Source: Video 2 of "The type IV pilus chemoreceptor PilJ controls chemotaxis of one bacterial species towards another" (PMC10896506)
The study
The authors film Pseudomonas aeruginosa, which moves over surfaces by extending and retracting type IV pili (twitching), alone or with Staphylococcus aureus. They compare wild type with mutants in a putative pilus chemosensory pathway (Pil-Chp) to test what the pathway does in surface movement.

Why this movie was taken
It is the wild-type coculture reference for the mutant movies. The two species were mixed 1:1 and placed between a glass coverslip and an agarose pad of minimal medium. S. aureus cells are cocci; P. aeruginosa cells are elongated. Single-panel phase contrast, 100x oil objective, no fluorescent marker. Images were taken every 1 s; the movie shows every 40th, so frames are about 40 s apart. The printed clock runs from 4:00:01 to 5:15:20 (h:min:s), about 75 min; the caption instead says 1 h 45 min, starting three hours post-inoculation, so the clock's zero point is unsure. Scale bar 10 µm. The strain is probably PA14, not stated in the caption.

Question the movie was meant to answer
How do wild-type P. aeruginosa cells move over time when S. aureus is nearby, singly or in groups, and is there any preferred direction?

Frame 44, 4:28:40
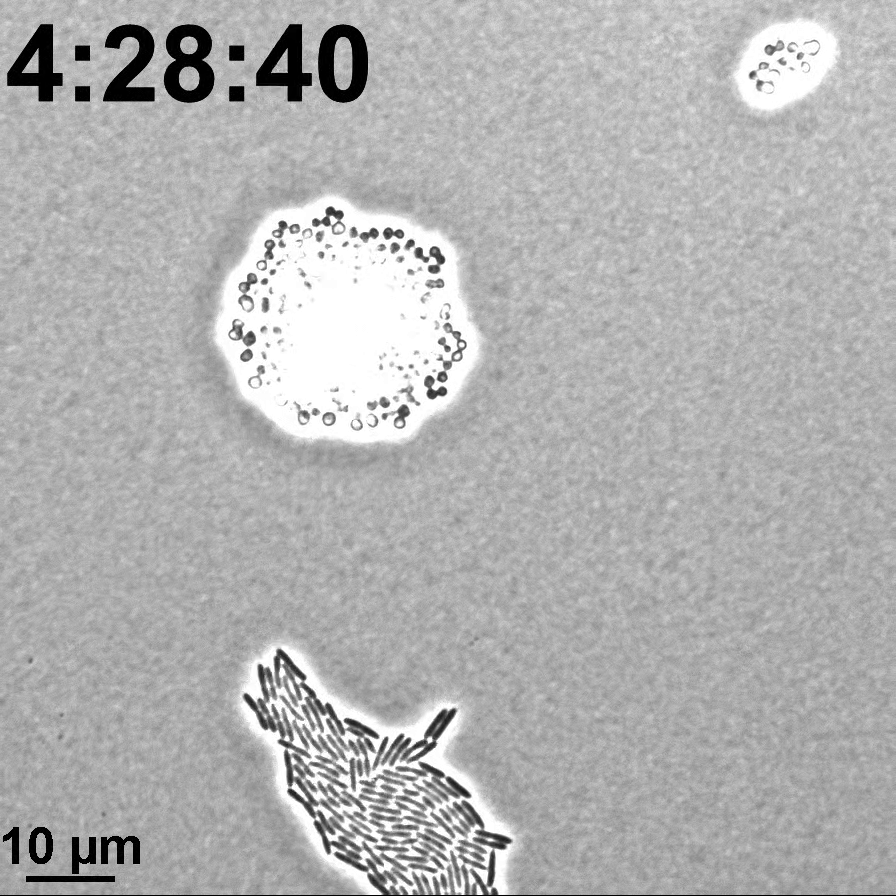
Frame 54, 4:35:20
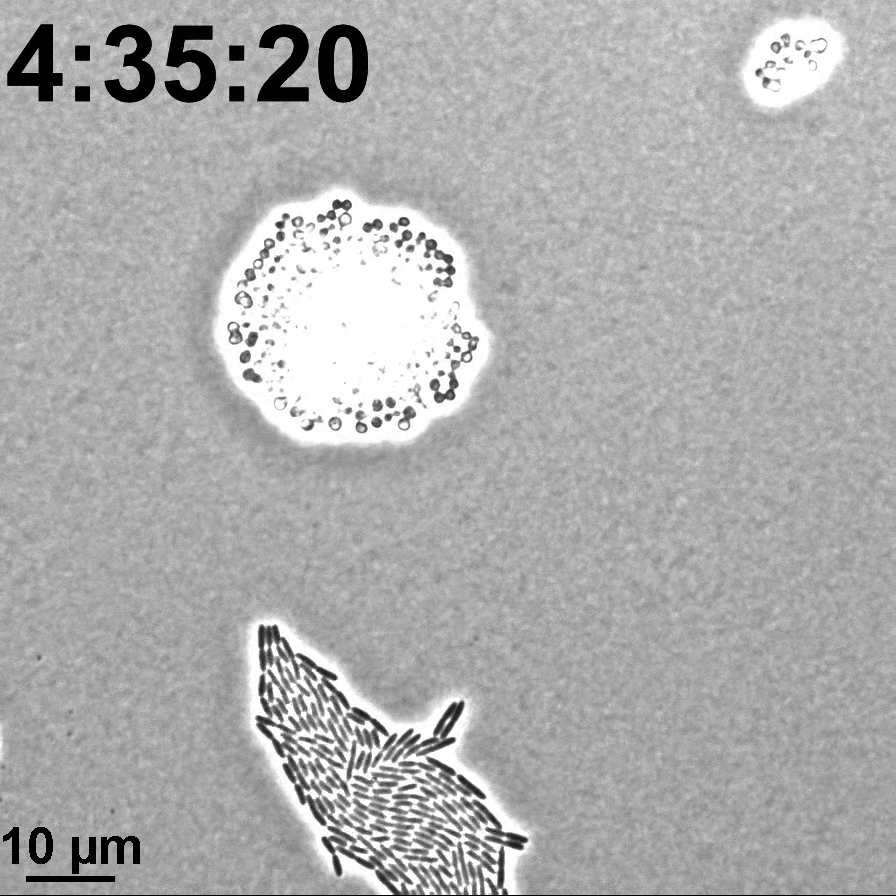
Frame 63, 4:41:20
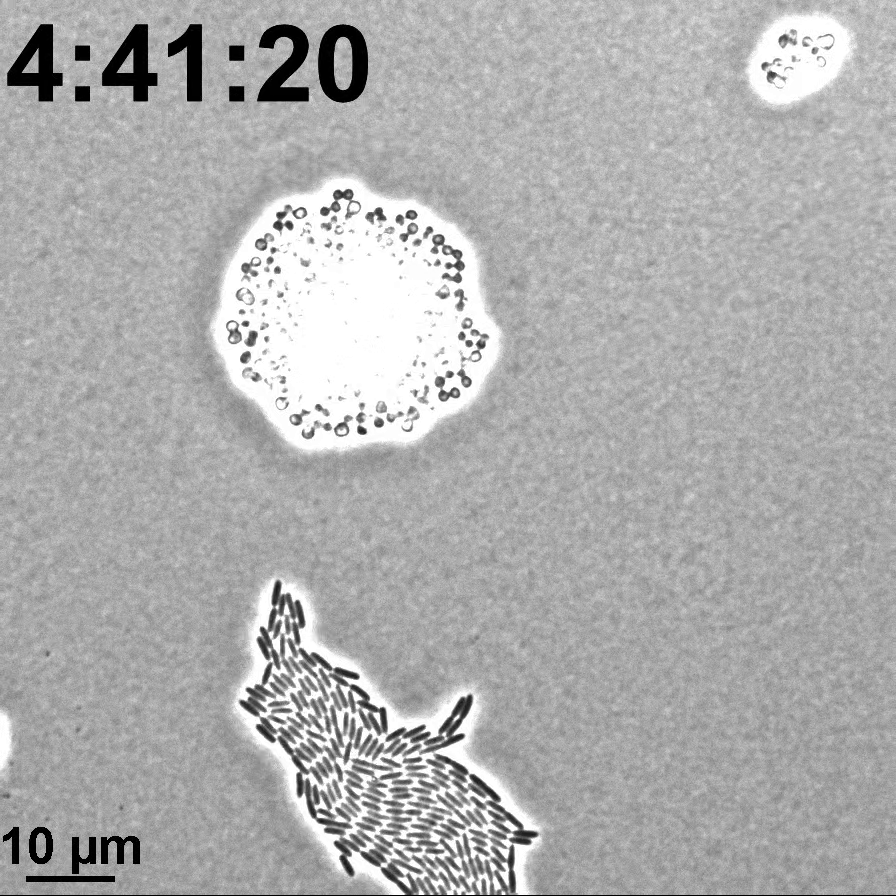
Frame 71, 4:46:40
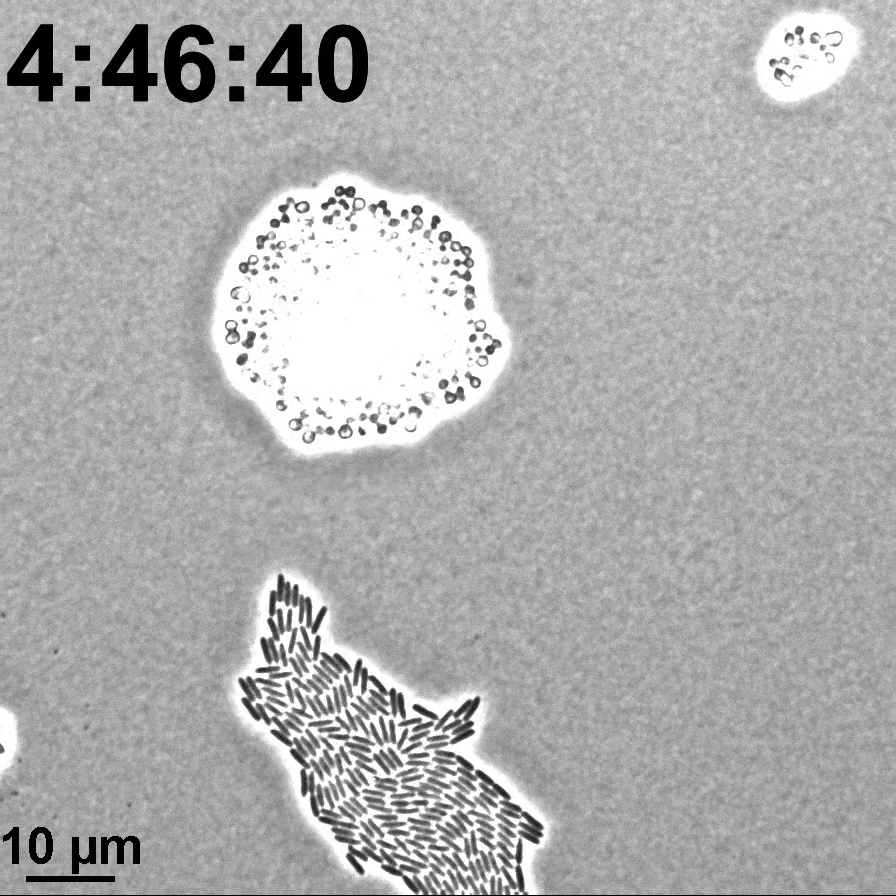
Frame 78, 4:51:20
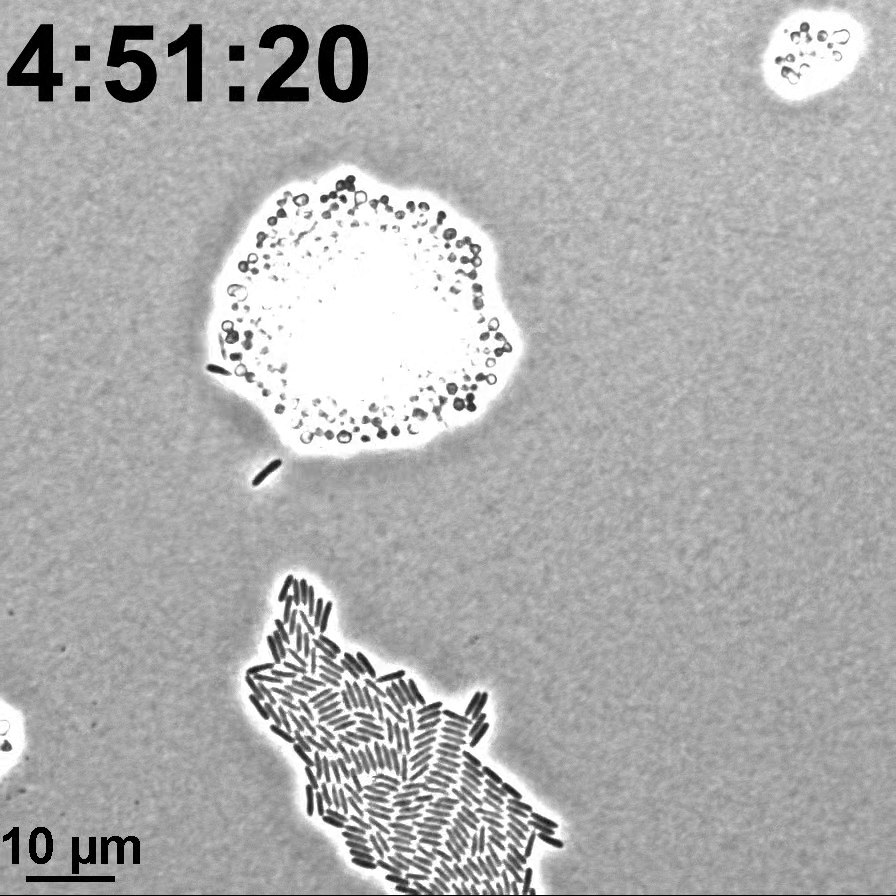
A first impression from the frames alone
Two fingers start at similar distances from the colony, but only one reorients and feeds rods to it. Seen: at the start both finger tips lie roughly 30 µm from the near rim and neither axis points squarely at the cocci. The long finger swings round until it points at the colony, advances in bursts and releases rods from 4:48:40. The short finger keeps a few parallel rods in nearly the same pose for 75 min. Inference: the turn of the long finger is better evidence of steering than arrival alone. The inactive short finger shows that nearness to S. aureus is not enough; rods may differ in pilus activity or cAMP state, or be locked by packing. A head start for the long finger remains possible.

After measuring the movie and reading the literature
One bacterial finger bends toward cocci, another stays
Of two fingers on one Pseudomonas raft, one bends roughly toward a Staphylococcus colony and sends cells to it while the other stays put, but one finger on a raft filmed with no Staphylococcus in view bends even more, so this bend alone is not evidence of steering.

What cannot be tested comes first. Whether fingers steer needs headings from many fields with and without S. aureus. Here there is one turning finger in coculture and one in monoculture, so turn frequency and turn direction cannot be compared.

The two fingers behave broadly as described. After correcting a steady drift, both tips start 32-34 µm from the cocci. The long finger points about 42 degrees off the colony until frame 53, and its largest advance, 6.9 µm in frames 37-53, runs off target. Over the next eight minutes or so its rods come round from -25 to 0 degrees, against a colony bearing near +16, and the tip moves 4.5 µm almost straight at the cocci. Rods detach at frame 74. The turn is turnover of the front rather than a swing: the old front persists as a left shoulder that later grows away.

The short finger stays about 50 degrees off target through frame 73 and hardly moves. It is not frozen, because its rods rearrange at frames 68-78. No rod was seen leaving it, though late rods leave other parts of the raft.

In the wild type alone, one measured finger turns about 75-90 degrees with no cocci in the field, beside two stubs that hold their pose by eye. A large turn, and a mixture of active and idle fingers, therefore need no visible target. That removes the turn as evidence of steering by itself.

Some measurements favour steering. The offset shrinks in every window, from -42 to -10 degrees, and 11 of 17 frames after release begins lie within 15 degrees of the colony centre, against none of 62 before frame 61. The monoculture turn would have ended on a virtual target in at most 22% of placements. Yet the coculture's own turn would look aimed for 15-22% of targets placed ahead of it, so one event is weak.

My reading, at about 0.65, is ordinary raft-edge behaviour, with chemotaxis acting on freed rods; steering of the finger keeps about 0.25. Packing, raft axis, head start and cAMP differences are all untested causes.

The paper pools single-cell trajectories and separates movers from colony-bound resters (Figs 2-5, S2, S3); no finger headings were found. The nearest paper opened, from 2019, already describes cells leaving an approaching raft to surround S. aureus, and edge tendrils in monoculture. Only the paired-finger detail, in one field, is left.

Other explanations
1. Steering of the finger by the S. aureus gradient (about 0.25). For: items a-b above; wild-type trajectories are biased to S. aureus (Fig 2B). Against: 1 of 2 fingers; off-target for 53 frames; a bigger turn with no target in view. A bias on top of spontaneous turning is not excluded.

2. Different cAMP or pilus state of the two fingers (below 0.1 as main cause). For: paper reports heterogeneous cAMP that rises in cells moving to and surrounding S. aureus. Against: no reporter here; short-finger rods rearrange at f68-78. Untested.

3. Packing lock of the short finger, a side branch with rods lying crosswise beneath. Fits the images; untested; a part of the preferred reading.

4. Head start or geometry: the long finger continues the raft's long axis and is nearer from about f37. May alone explain where the first rods leave. Untested.

5. Drift artefact: excluded for the turn, since heading does not depend on translation and positions were registered.

6. Growth alone: lobes of ΔpilK microcolonies labelled 'growing' also reshape in monoculture (S5) and coculture (S7). By eye only, 2 movies, not measured.

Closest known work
Nearest: PMC6910820 (Limoli 2019, eLife; opened). Same: rafts approach S. aureus, individual cells exit, move to and surround it; raft leading edges tracked for speed; alignment and 'group tendril formation at the edges' described as normal in monoculture. Different: in the passages read, no heading of individual fingers and no idle-versus-active pair. Left as new: only that descriptive detail, in one field.
PMC10896506 (source; opened): directional bias of single cells, movers and resters.
PMC5253354 (opened): leading-edge rafts reorient and are guided by furrows, no second species.
PMC11389416 (opened): cells leave singly and invade S. aureus; no fingers.
PMC12632253 (review; opened): Pil-Chp control of direction.
PMC11371657 and PMC7330051: found, not opened.

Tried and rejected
Large-lag phase correlation gave inconsistent drift; consecutive-frame registration was used. Two attempts at the monoculture tip failed; the third worked, checked on overlays. Long-tip values from f109 jump to merged rods near the colony and were discarded. Nearest-rim bearing is unstable once rods line the rim, so the centre was used. S4 and S17 lack a compact raft with a comparable finger pair and were not scored. My first draft called the monoculture comparison decisive; the virtual-target and window counts do not allow that, so the claim was narrowed.

